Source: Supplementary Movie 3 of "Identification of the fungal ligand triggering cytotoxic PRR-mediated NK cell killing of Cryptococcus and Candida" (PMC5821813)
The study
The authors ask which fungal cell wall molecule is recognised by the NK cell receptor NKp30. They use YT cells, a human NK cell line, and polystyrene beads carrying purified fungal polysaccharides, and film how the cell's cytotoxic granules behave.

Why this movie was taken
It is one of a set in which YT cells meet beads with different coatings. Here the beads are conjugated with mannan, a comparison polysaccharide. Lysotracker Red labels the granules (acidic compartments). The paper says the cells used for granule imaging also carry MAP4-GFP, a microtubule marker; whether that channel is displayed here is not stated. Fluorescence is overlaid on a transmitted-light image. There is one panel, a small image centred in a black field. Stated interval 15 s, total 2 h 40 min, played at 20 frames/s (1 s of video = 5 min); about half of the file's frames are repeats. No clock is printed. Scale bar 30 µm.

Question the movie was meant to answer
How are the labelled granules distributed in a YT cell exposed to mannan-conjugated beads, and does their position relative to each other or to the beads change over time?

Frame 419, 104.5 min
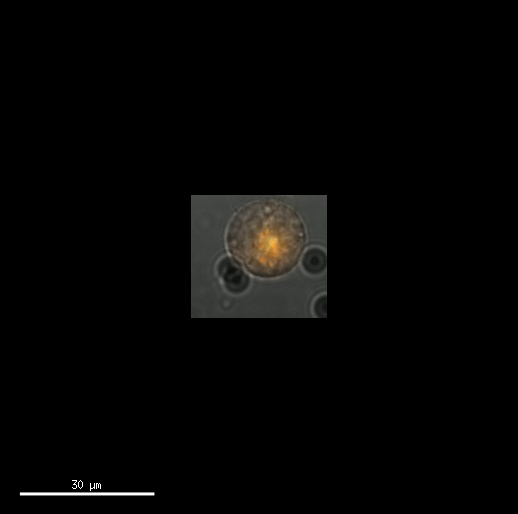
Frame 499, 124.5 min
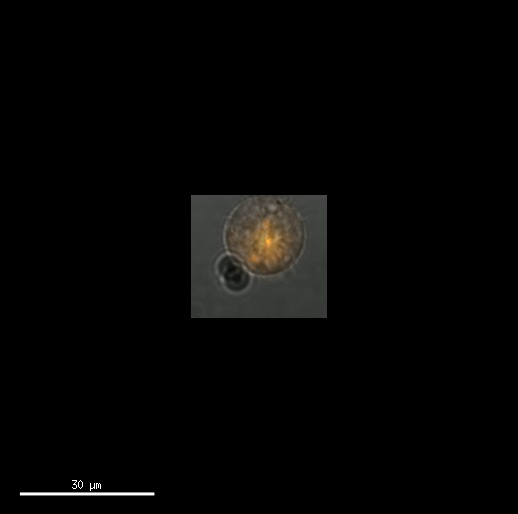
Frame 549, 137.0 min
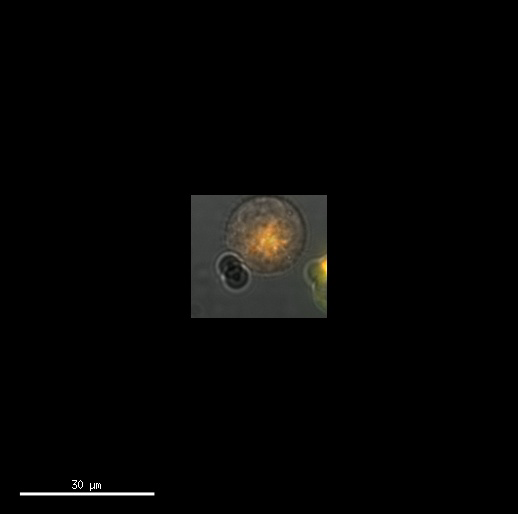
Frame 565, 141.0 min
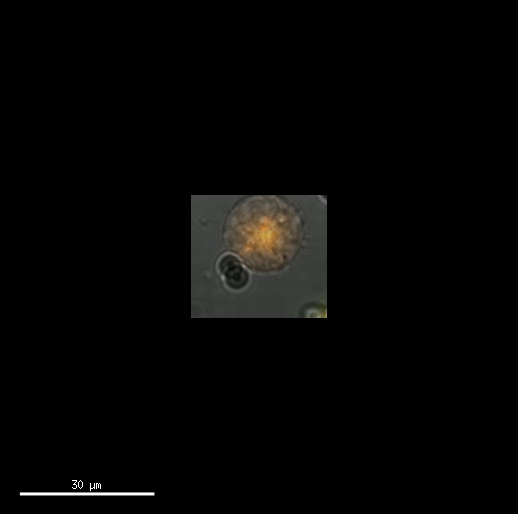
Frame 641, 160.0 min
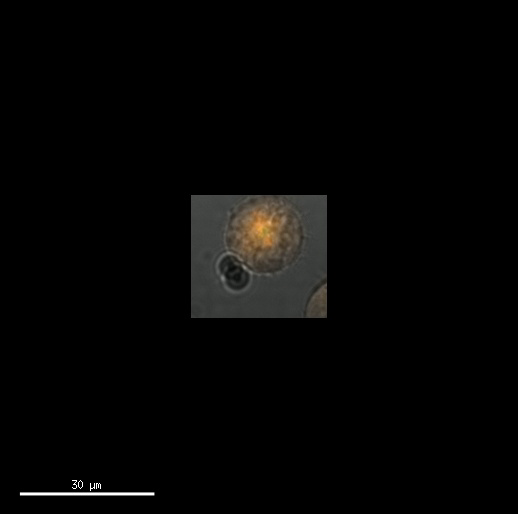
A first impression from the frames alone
Minor granule clusters recur in the bead-facing sector late in the contact, while the organising centre stays back. A small Lysotracker-positive cluster, separate from the main group, lies on the bead-facing side in many late sampled frames: 104.5, 105.0, 114.2, 123.2, 124.5, 137.0, 141.0, 141.5, 150.8 and 155.2 min. No comparably separate bead-side cluster is obvious in the sheets before about 60 min, although fans toward the bead-adjacent margin appear at 63 and 68.5 min. The notes treat these as isolated excursions. Taken together they suggest a late bias that never recruits the centre. NK cells normally bring granules to a contact by moving the centre with the granules on it. A detached minority could be kinesin-driven granules probing or weakly captured at a low-strength contact, or incomplete retention at the centre. Changing focal plane, tilt and selective attention to the bead side are real alternatives.

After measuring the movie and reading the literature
Bead-side granule clump in one cell
In one immune cell touching mannan-coated beads, a small granule clump really does sit on the bead side late in the film, but it starts earlier, drifts across the bead direction, and cannot be told apart from a chance side-arm of a loosely gathered granule mass.

First, what is missing. This is one YT cell with one bead pair and no second mannan movie. There is no motor perturbation and no volume data, and red and green are inseparable (r = 0.99), so the organising centre is not measured apart from the granules. Capture by the mannan contact can be neither shown nor excluded.

NK cells normally gather granules at the microtubule-organising centre and bring both to a target. The reader saw small granule clumps on the bead side late in this film. They are there: a detector finds one within about 40° of the bead at every listed time checked, and they are visible. In sharp frames, clumps beyond 3.5 µm occupy the bead sector in 55% of frames after 100 min, 46% at 60-100 min and 9% before 60 min; the late mean over all sectors is 19% and the peak is at the bead. Counting nearer clumps, an upward sector is fuller (62% against 49%).

Two parts of the claim need changing. The arm is not late: it is present from 40-60 min, off the bead axis. And the centre did not simply stay back: the focus came from 12.0 to 8.2 µm of the beads at 76 min, then returned to 11.2 µm.

Does the clump follow the bead? The test is weak because the late bead direction varies by only 7-16°. The offset drifts from -45° to +22°, unlike a stable capture. But 91-92% of late points stay within 30°, and detrended angles correlate positively (+0.27 to +0.45), partly expected from a shared reference point. The crossing coincides with a blank, blurred stretch, so two clumps may be involved.

In the last quarter, none of five other cells has a bead-side excess (0-13% of frames against 40%), which favours the reader. Yet bead-side clumps do occur earlier in the NKp30-blocked cell (41-56%), the knockdown cell (69%) and the beta-glucan cell (66%), and strong arms pointing elsewhere are common. The beta-glucan cell, whose focus ends 6.9 µm from the bead, shows that the method detects true polarisation.

The paper says only that mannan gave no response, and draws no figure from this movie. Mobile and incompletely converged NK granules are known.

The likeliest reading (60%) is an outlying arm of a loosely gathered mass lying near the bead direction by chance. What moves it is untested. Many cells, a separable centrosome marker and volumetric imaging would decide.

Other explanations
1. Weak capture or kinesin-driven probing at the mannan contact (about 15%). For: late bead sector 55% vs 19% mean, staying within 30°, detrended rho +0.27 to +0.45, absent late in 5 of 5 other movies. Against: starts off-axis at 40-60 min and overshoots, n=1, bead-side clumps also in NKp30-blocked and knockdown cells. Motor untested.
2. Changing focus or tilt showing a fixed peripheral clump (about 15%). For: detection depends on sharpness, blank spells coincide with blurred stretches. Against: angular drift; the early-late difference survives in sharp frames.
3. Partial, reversed polarisation of the whole mass, leaving stragglers (about 8%). For: mass moves to 8.2 µm of the bead and back. Against: clump peaks after the return; cell rolling gives the same.
4. Display or compression artefact (about 2%). Coarse chroma, up to 94 saturated red pixels early, but the clump persists for many frames.

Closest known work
Nearest: PMC2943471 (opened): about 70% of lytic granules in unstimulated NK cells are mobile, with directed microtubule-based movement. Same: granule excursions need no target. Left as new: only the hour-long bead-side position in 1 cell.
PMC11844255 (opened): NK granules stay dispersed from MTOC/Golgi without GCC2. Same: incomplete convergence; differs: genetic loss.
PMC2791175 (opened): weak signals in CTLs polarise the centrosome without granules. Differs: opposite separation, T cells.
PMC9088006 (opened): review; kinesin-1 and Arl8b/KIF5B/SKIP in granule and MTOC positioning, role unsettled. Differs: no inert beads.

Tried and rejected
Block-rotation p values (below 0.005) favour bead bias but treat one persistent arm as independent blocks; not used. Raw negative cluster-bead correlation as proof of non-tracking: withdrawn, since detrending makes it positive. Separate MAP4-GFP map: impossible, r 0.99. Polar correlation to prove cell turning: inconclusive. Area-normalised sectors: late bead sector remains high, so it is not just available area. Bead tracking jumped to passing beads at 56-62 min; median filter used. Movie 7 has no scale bar, so its radii assume a cell radius of 8.5 µm. Movie 5 and 7 scores use a fixed cell centre.

